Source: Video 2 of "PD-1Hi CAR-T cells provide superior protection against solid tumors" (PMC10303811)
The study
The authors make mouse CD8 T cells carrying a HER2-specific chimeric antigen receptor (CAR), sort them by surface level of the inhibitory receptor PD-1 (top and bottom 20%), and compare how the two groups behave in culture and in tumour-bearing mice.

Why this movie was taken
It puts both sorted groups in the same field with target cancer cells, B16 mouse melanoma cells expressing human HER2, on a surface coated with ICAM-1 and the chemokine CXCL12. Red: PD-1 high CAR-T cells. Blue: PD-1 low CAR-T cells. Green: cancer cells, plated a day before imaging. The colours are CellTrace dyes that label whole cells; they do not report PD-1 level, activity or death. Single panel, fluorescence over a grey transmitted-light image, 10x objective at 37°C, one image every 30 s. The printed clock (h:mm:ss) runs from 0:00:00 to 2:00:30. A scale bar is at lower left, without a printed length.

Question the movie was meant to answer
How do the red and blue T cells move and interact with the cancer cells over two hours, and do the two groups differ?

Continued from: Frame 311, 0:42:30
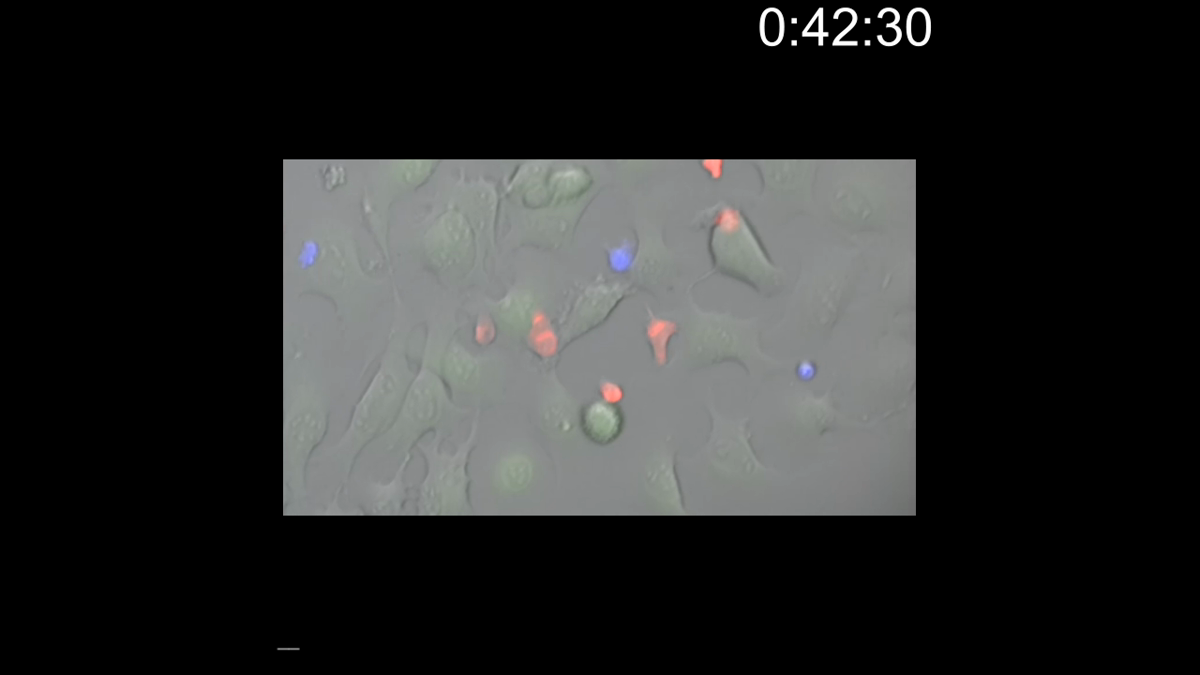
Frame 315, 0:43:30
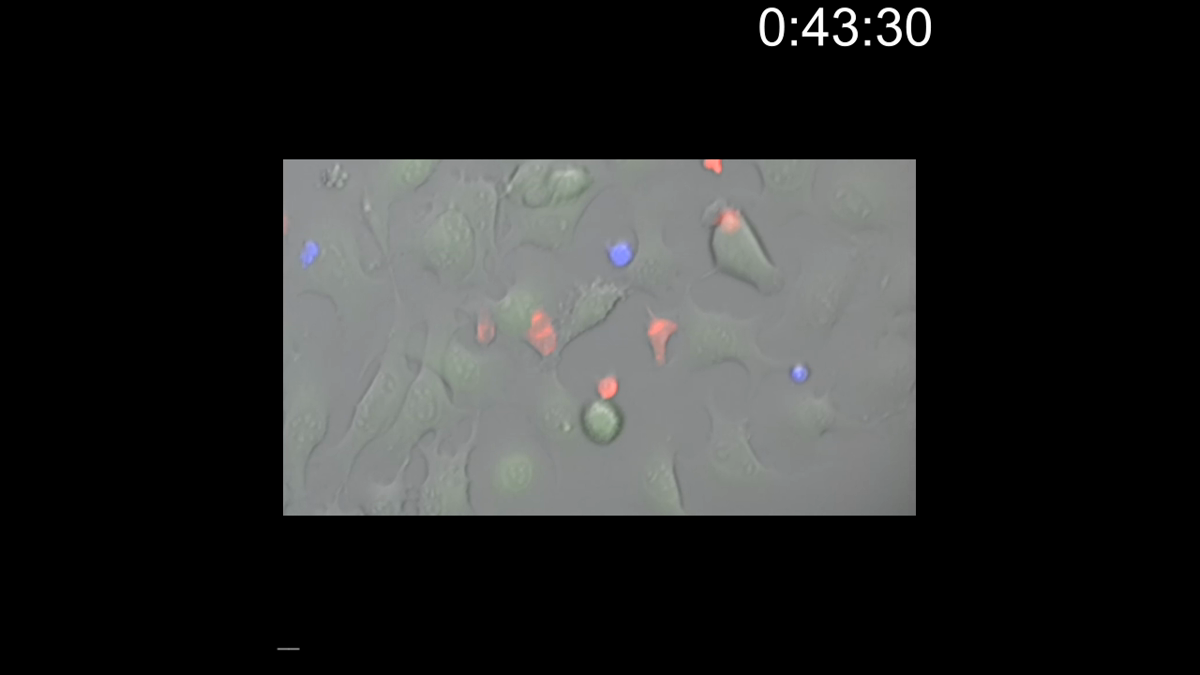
The central melanoma cell is now clearly blebbing, which strengthens the case for lytic injury. The small protrusions along its upper edge multiply and sharpen within a minute, and its lower border turns scalloped, as expected if actomyosin contraction is detaching membrane from cortex. The PD-1 low cell finishes withdrawing its projections and sits round beside the neighbouring target, while the PD-1 high cell stays at the dying cell's opposite tip. Blebbing is heaviest at the end the PD-1 low cell just left, so a hit from that cell is plausible but not proven.

On the second target, the translucent body beside the PD-1 high cell gathers into a rounder shape, as a T cell pulling its rear free would, and the target itself stays smooth. Its thin side tether shortens or fades, probably as adhesion gives way.

At the first target, the PD-1 high cell swings to the top and lengthens outward on a narrow contact, perhaps close to release. Another PD-1 high cell enters at the field's edge, while the round PD-1 low cell shifts about half a diameter.

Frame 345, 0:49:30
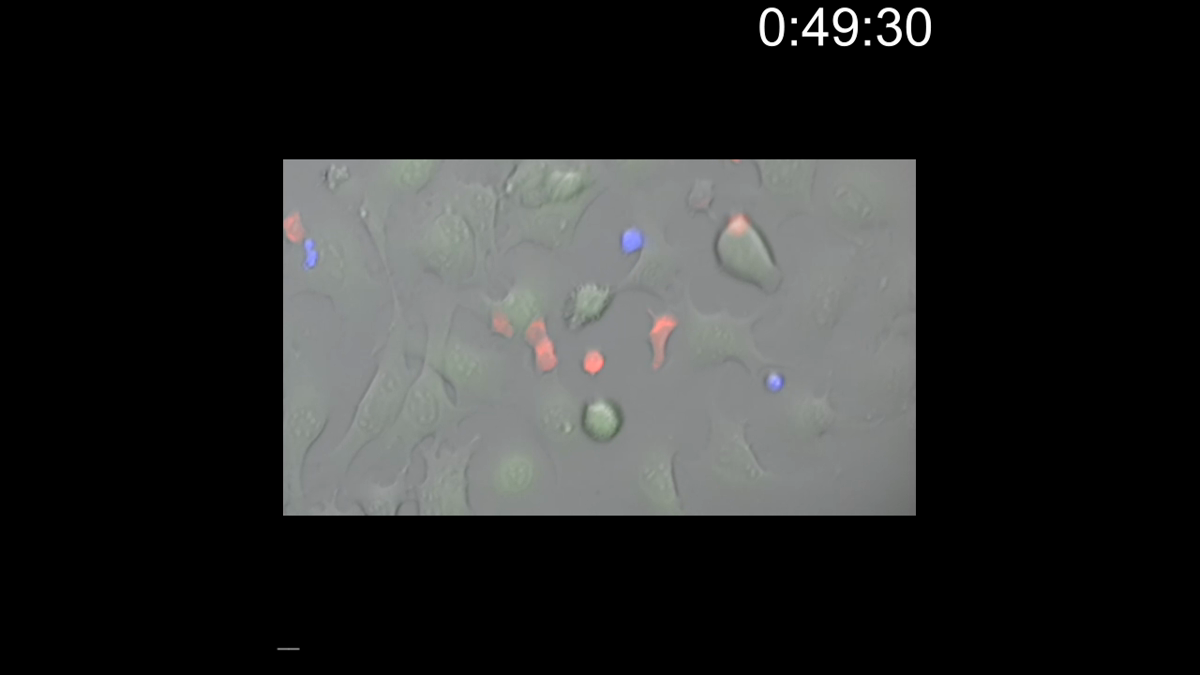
The central melanoma cell loses its last anchorage and collapses into a compact, blebbing body, completing the sequence expected of lytic injury. Blebs spread along its lower tail, which recoils mostly between 0:47:30 and 0:49:00, probably as actomyosin tension overcomes failing adhesions. It keeps its dye, so it has not visibly lysed.

At the first target, the PD-1 high cell stretches on a thinning contact, lets go by 0:49:00 and rounds up, more than 20 minutes after that target collapsed. In other cytotoxic T cells, shedding of engaged receptors at the synapse helps such release (PMC7614748); here that is a guess.

The weakly dyed T cell pulls away from the second target by about 0:46:00, its trace of PD-1 high dye gathered toward its rear, and changes shape as it crawls. It has crossed the whole target without visibly stopping for long. The target shortens into a smooth pear beneath its other PD-1 high partner, and the lack of blebbing suits mitotic rounding better than lytic injury.

The round PD-1 low cell shifts more than one diameter, mostly after 0:47:30, reopening weak crawling or drift.

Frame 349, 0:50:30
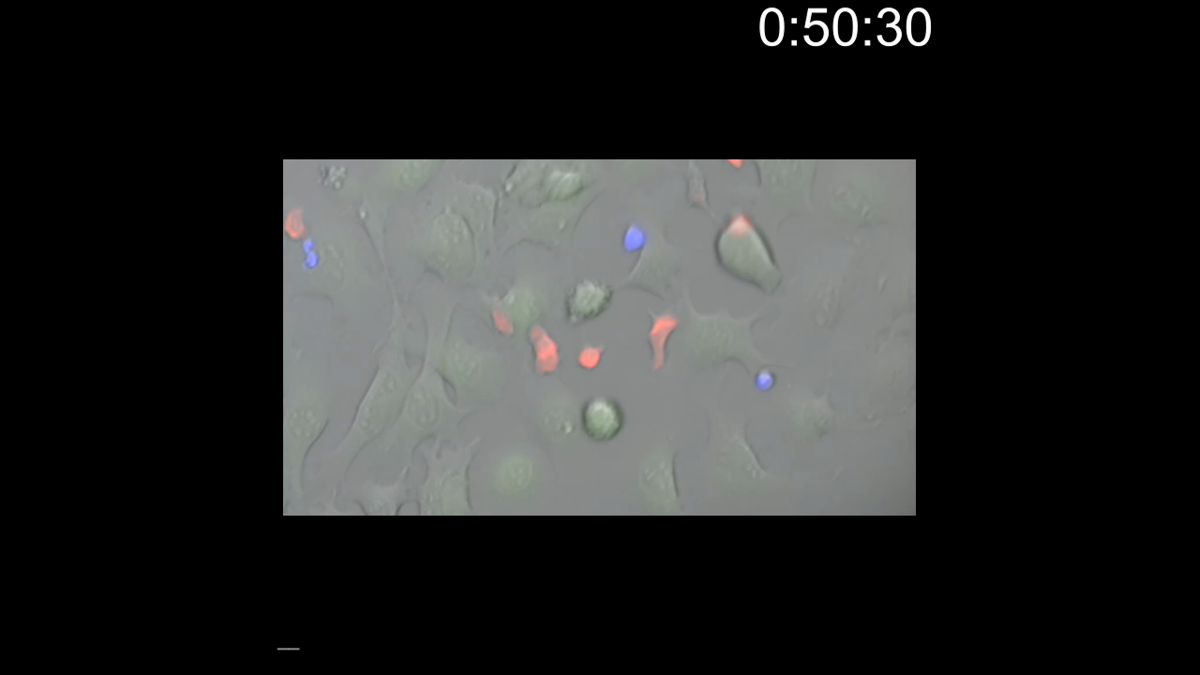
The weakly dyed T cell keeps crawling away from the second melanoma target. It changes from broad to elongated, with its dye toward the rear, while a thin strand runs back toward the tip held by the PD-1 high cell. The strand is probably its stretched uropod or a membrane tether left by the recent contact. The target beneath the attached PD-1 high cell keeps its smooth pear shape and does not visibly bleb.

The PD-1 high cell that released the first target moves less than half a diameter and grows a small point, a possible sign of repolarisation. The PD-1 low cell that left the central target becomes angular against the neighbouring melanoma cell, perhaps starting a new engagement, but that neighbour stays spread.

The round PD-1 low cell moves another half diameter or more, in two similar steps, without a visible front, so drift remains possible. The blebbing central target retracts slightly further; it and the first target keep their dye.

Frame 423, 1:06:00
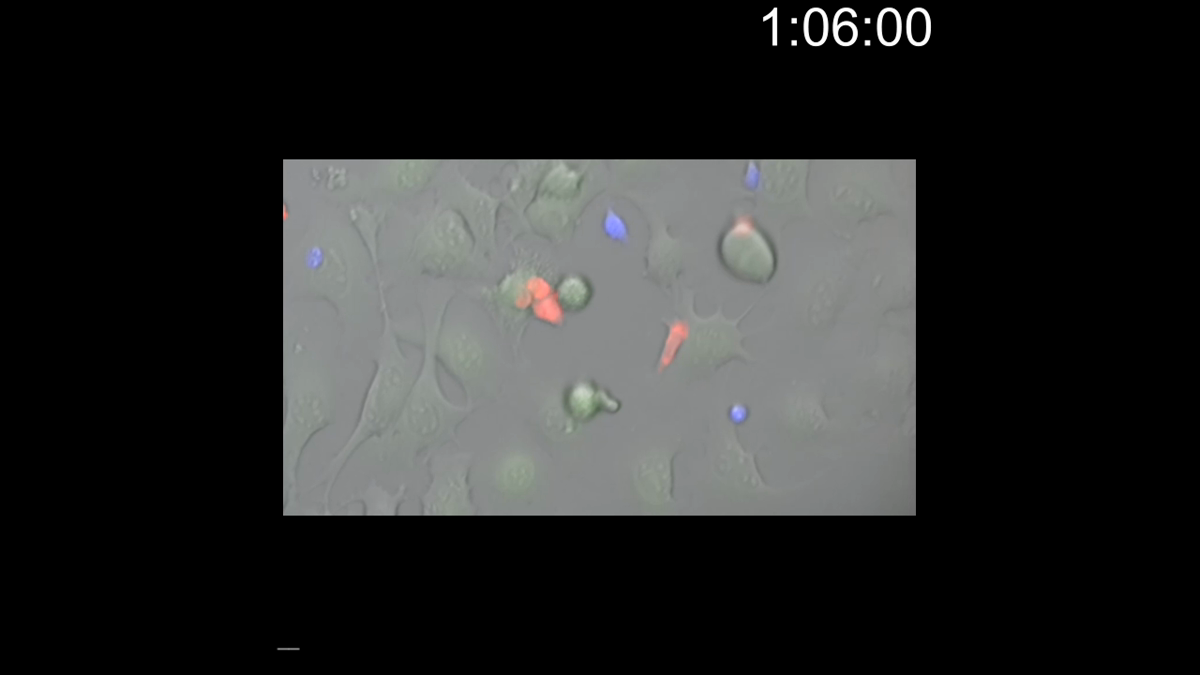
PD-1 high cells now gather on a fresh target. The dim (earlier faint) PD-1 high cell and the larger elongated one have flanked this melanoma cell for some time. The cell that released the first victim crawls to the collapsed central target, touches it by 0:56:30, then passes next door, and by about 1:02:00 the three form a trio. Chemotaxis, perhaps via T-cell chemokines, or chance crawling could explain this. Fine granules appear at the margin of that melanoma cell by about 1:00:00, just as the newcomer is arriving, and granules and radiating strands surround it by 1:06:00. They are probably retraction fibres or small blebs, so early injury is possible, and the two cells already there are the likelier source.

The central target's blebs subside between 0:55:30 and 0:58:00, leaving a smooth, dye-filled sphere. The first target instead resumes protruding: a stalked bleb grows by 1:00:30, swings round and lengthens, suggesting late apoptotic remodelling without lysis. The second target loses its tail and rounds smoothly beneath its PD-1 high partner, as a mitotic cell would, although injury is not excluded.

The PD-1 low cell leaves its new neighbour by 0:58:00; that melanoma cell narrows without blebbing. The round PD-1 low cell travels almost three diameters, then stalls, leaving drift possible. The weakly dyed T cell crawls out of the field.

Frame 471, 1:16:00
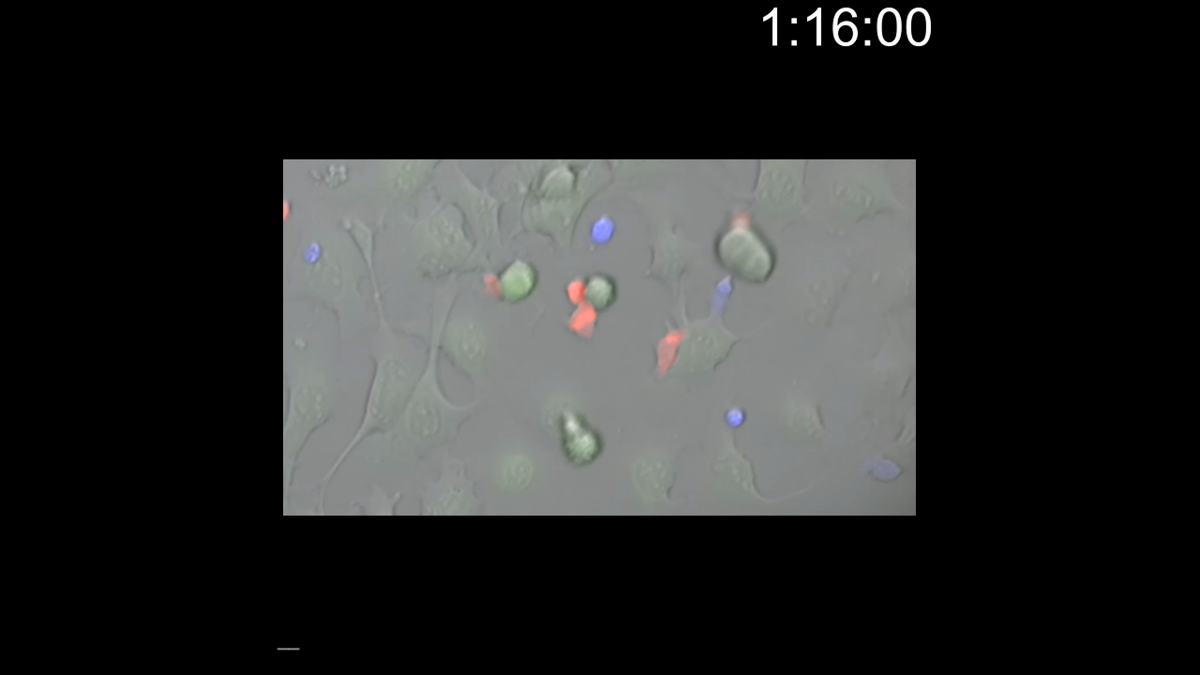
The fresh melanoma target now completes its collapse, so the granules and strands around it probably marked early injury. After the two bright PD-1 high cells leave by 1:09:30, the dim one stays and shifts to the far side. The target then pulls in its granular margin, mostly after 1:11:00, and is a compact, dye-filled sphere by 1:16:00. Its dye probably looks brighter because the cell is thicker. Delayed CAR-driven killing fits; the dim cell and the larger bright one were there when the granules began, so they are likelier sources than the late arrival, and mitotic rounding is not excluded.

The two bright PD-1 high cells gather at the already collapsed central target, perhaps still recognising HER2 on its surface. A PD-1 low cell instead crosses the rounded second target by 1:12:30, skirts its lower end and stretches toward a spread melanoma cell. That spread target remains attached despite its persistent PD-1 high partner.

The first target's stalked bleb swings round as its body shifts more than one diameter, suggesting weak anchorage, still without visible lysis.

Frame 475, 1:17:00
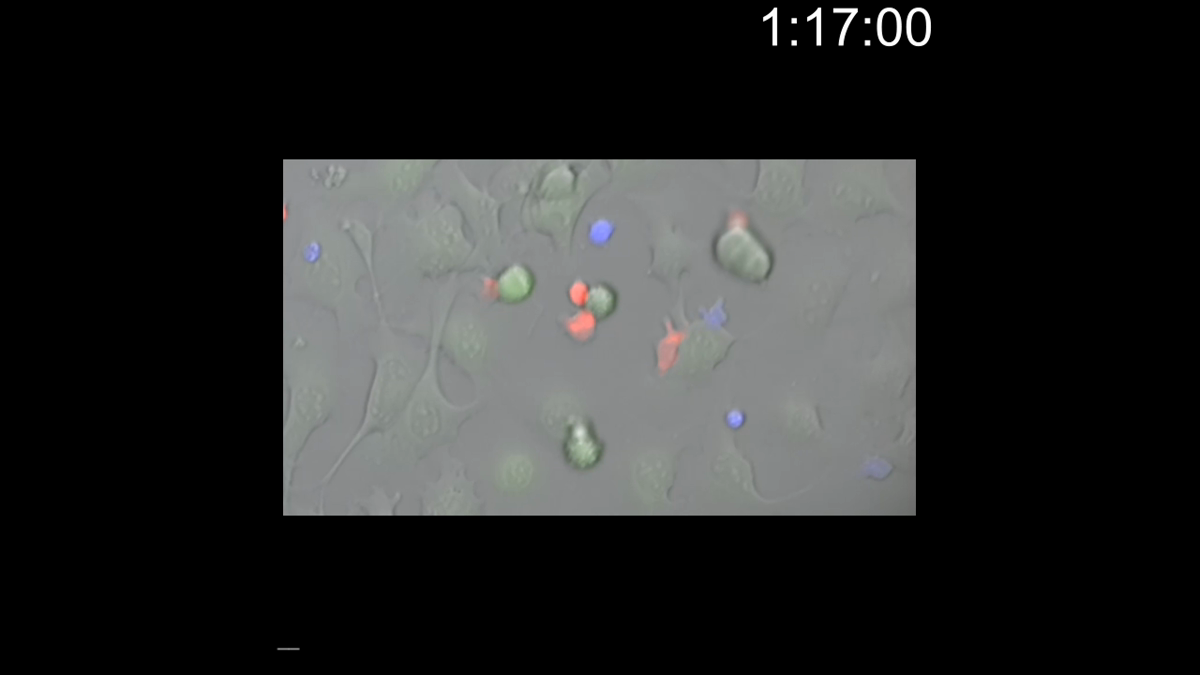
A PD-1 low and a PD-1 high cell now share the same spread melanoma target, as both groups did at the central melanoma cell before it blebbed, but here they lie side by side at its edge. The PD-1 low cell crawls front-first onto the target's upper edge by 1:16:30, pulls in its long rear, and by 1:17:00 is a compact body with several spikes. That switch from a polarised to a spiky shape fits a change from migration to probing, perhaps the start of CAR engagement, but 30 s of contact is too short to call a synapse. Its PD-1 high neighbour stays put and extends a thin process from its upper end. The target remains spread, so it shows no response yet.

The collapsed central target slides less than half a diameter while both PD-1 high cells stay against it, and the lower one compacts. Having lost its anchorage, it is probably easily moved by T-cell pulling or fluid drift. The first target's stalked bleb shortens or tilts upright, so remodelling continues, and that target keeps its dye.

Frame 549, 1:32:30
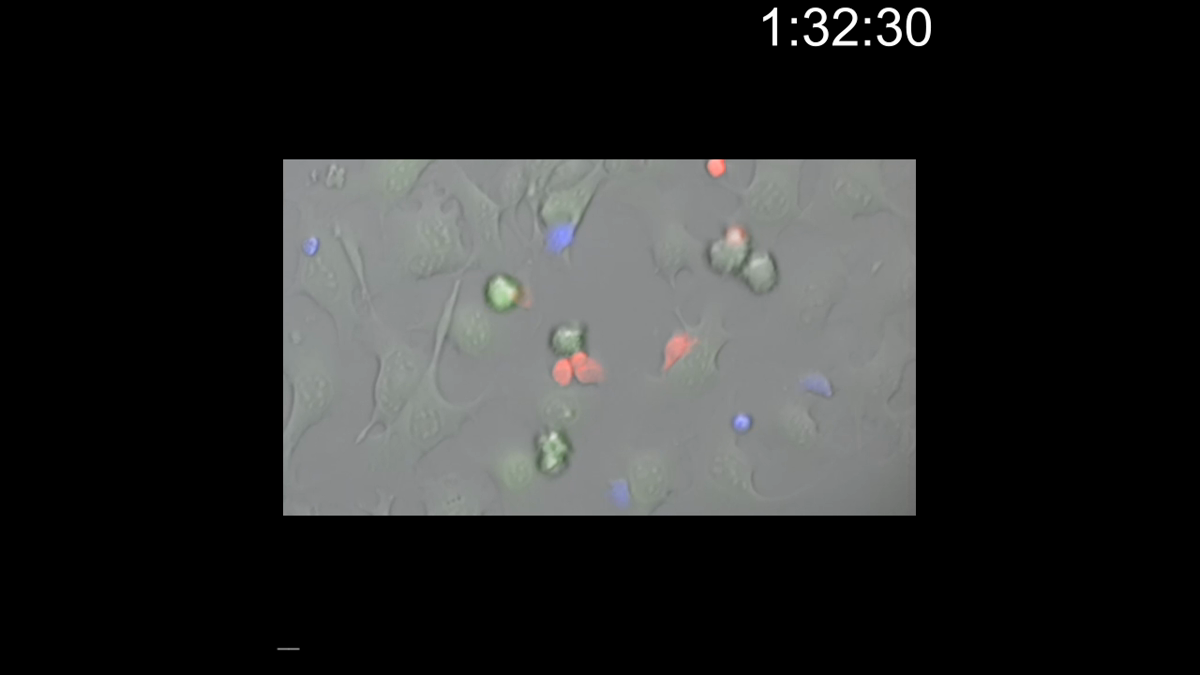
The second target, held by a PD-1 high cell since about 0:34:00, now divides. It lengthens by 1:20:00, blebs first at the pole away from the T cell and then at both ends, and a waist narrows it into two similar-sized bodies between 1:23:00 and 1:25:00. Both smooth partly by 1:32:30. Blebs at the poles are normal while the furrow closes in dividing cells (PMC8065111). With the loss of its nuclear outlines near 0:32:00 and its smooth rounding, this makes a slow mitosis of about 50 minutes the likeliest reading of the whole sequence. Apoptotic splitting remains possible, and respreading of both halves would favour division.

The first target's stalk lengthens, curls and gathers into a lobed, dye-filled clump, consistent with late apoptosis without lysis. The collapsed central target grows rough again by 1:30:00 and shifts more than one diameter with its PD-1 high cluster, perhaps pulled by it. The dim PD-1 high cell circles its bright, spherical target, which does not divide.

The spiky PD-1 low cell was only probing: it slides along the PD-1 high cell, leaves the shared target by 1:22:30 and crawls toward the lower edge, while its PD-1 high neighbour stays and the target remains spread. Another PD-1 low cell reaches a melanoma tip by about 1:30:00 and spreads there, perhaps beginning engagement.

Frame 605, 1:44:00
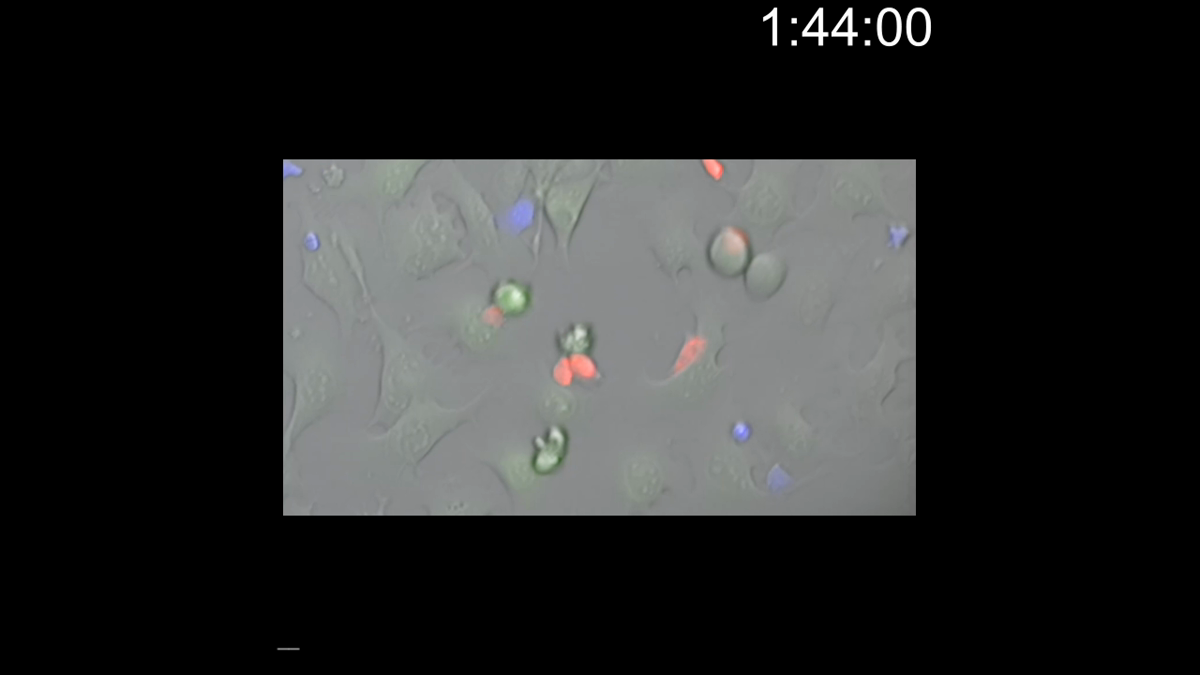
The two halves of the second melanoma target stop blebbing and become smooth, slightly larger ovals, and the one without a T cell loses its thick border by 1:44:00. Daughter cells relaxing their cortex and starting to flatten would do this. Neither half extends a lamella yet, so swelling of injured cells is not excluded. The attached PD-1 high cell flattens into a cap, keeping its contact.

The first target's clump opens into a curved, dye-filled body with a small side lobe, continuing late remodelling. The central target stays rough while its PD-1 high partners rearrange around it. The dim PD-1 high cell crosses over its spherical target to the side facing a spread neighbour.

PD-1 low cells mostly search: the one spread at a melanoma tip leaves from about 1:36:30, so it was probably probing, and another crawls past the round cell towards the lower edge. One PD-1 low cell does not search, and stays compact on the same spread melanoma cell near the side of the field, as it has since about 0:23:30.

A melanoma cell without visible T-cell contact withdraws its long process by 1:36:30 yet stays spread, so retraction alone does not indicate killing.

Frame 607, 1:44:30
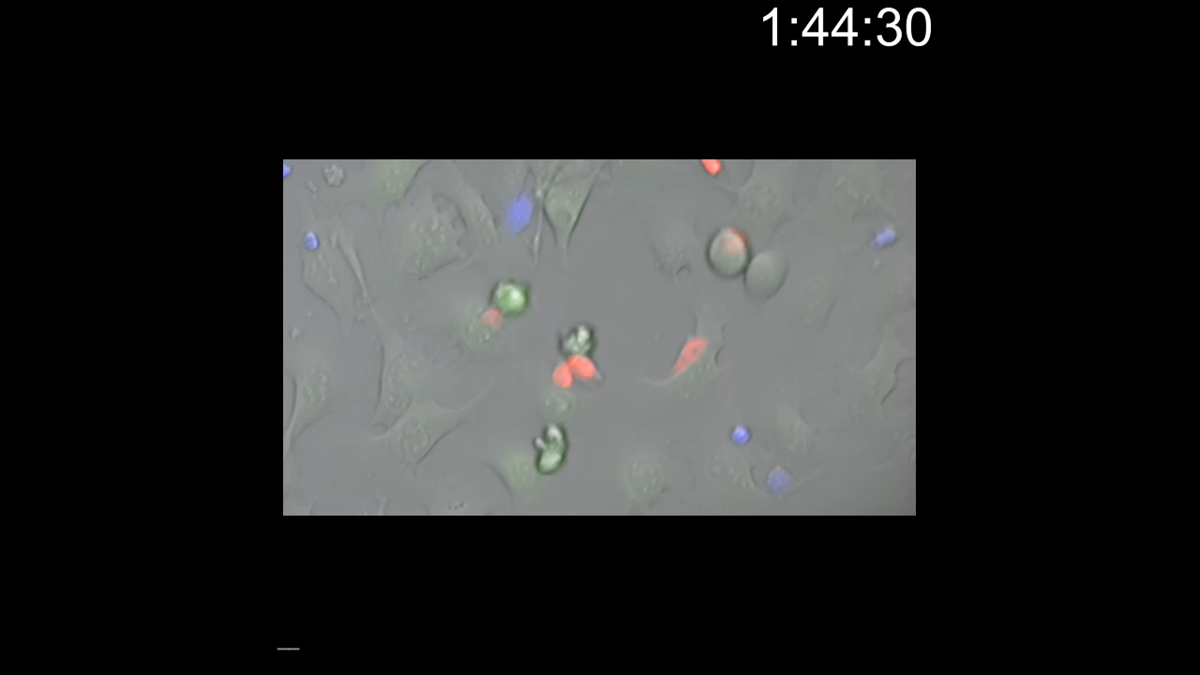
The T cells remain divided between searching and holding, and the clearest change is in a searching PD-1 low cell at the side of the field. It gathers its star-like protrusions into an elongated body and moves over half a body length inward, with no melanoma cell obviously in its grip. It is probably repolarising, with competing actin protrusions giving way to one dominant axis, though a single step cannot show whether the heading will persist. The PD-1 low cell near the lower edge rounds off its corners and hardly travels, perhaps a pause. A PD-1 high cell slides further out of the upper edge, so searching is not confined to one group.

The PD-1 high cells at the central target, the divided target and the spread target all keep their contacts. The two smooth halves do not visibly enlarge or extend lamellae, so division versus injury stays open. The first and central targets shift slightly and keep their dye, showing no sign of lysis.

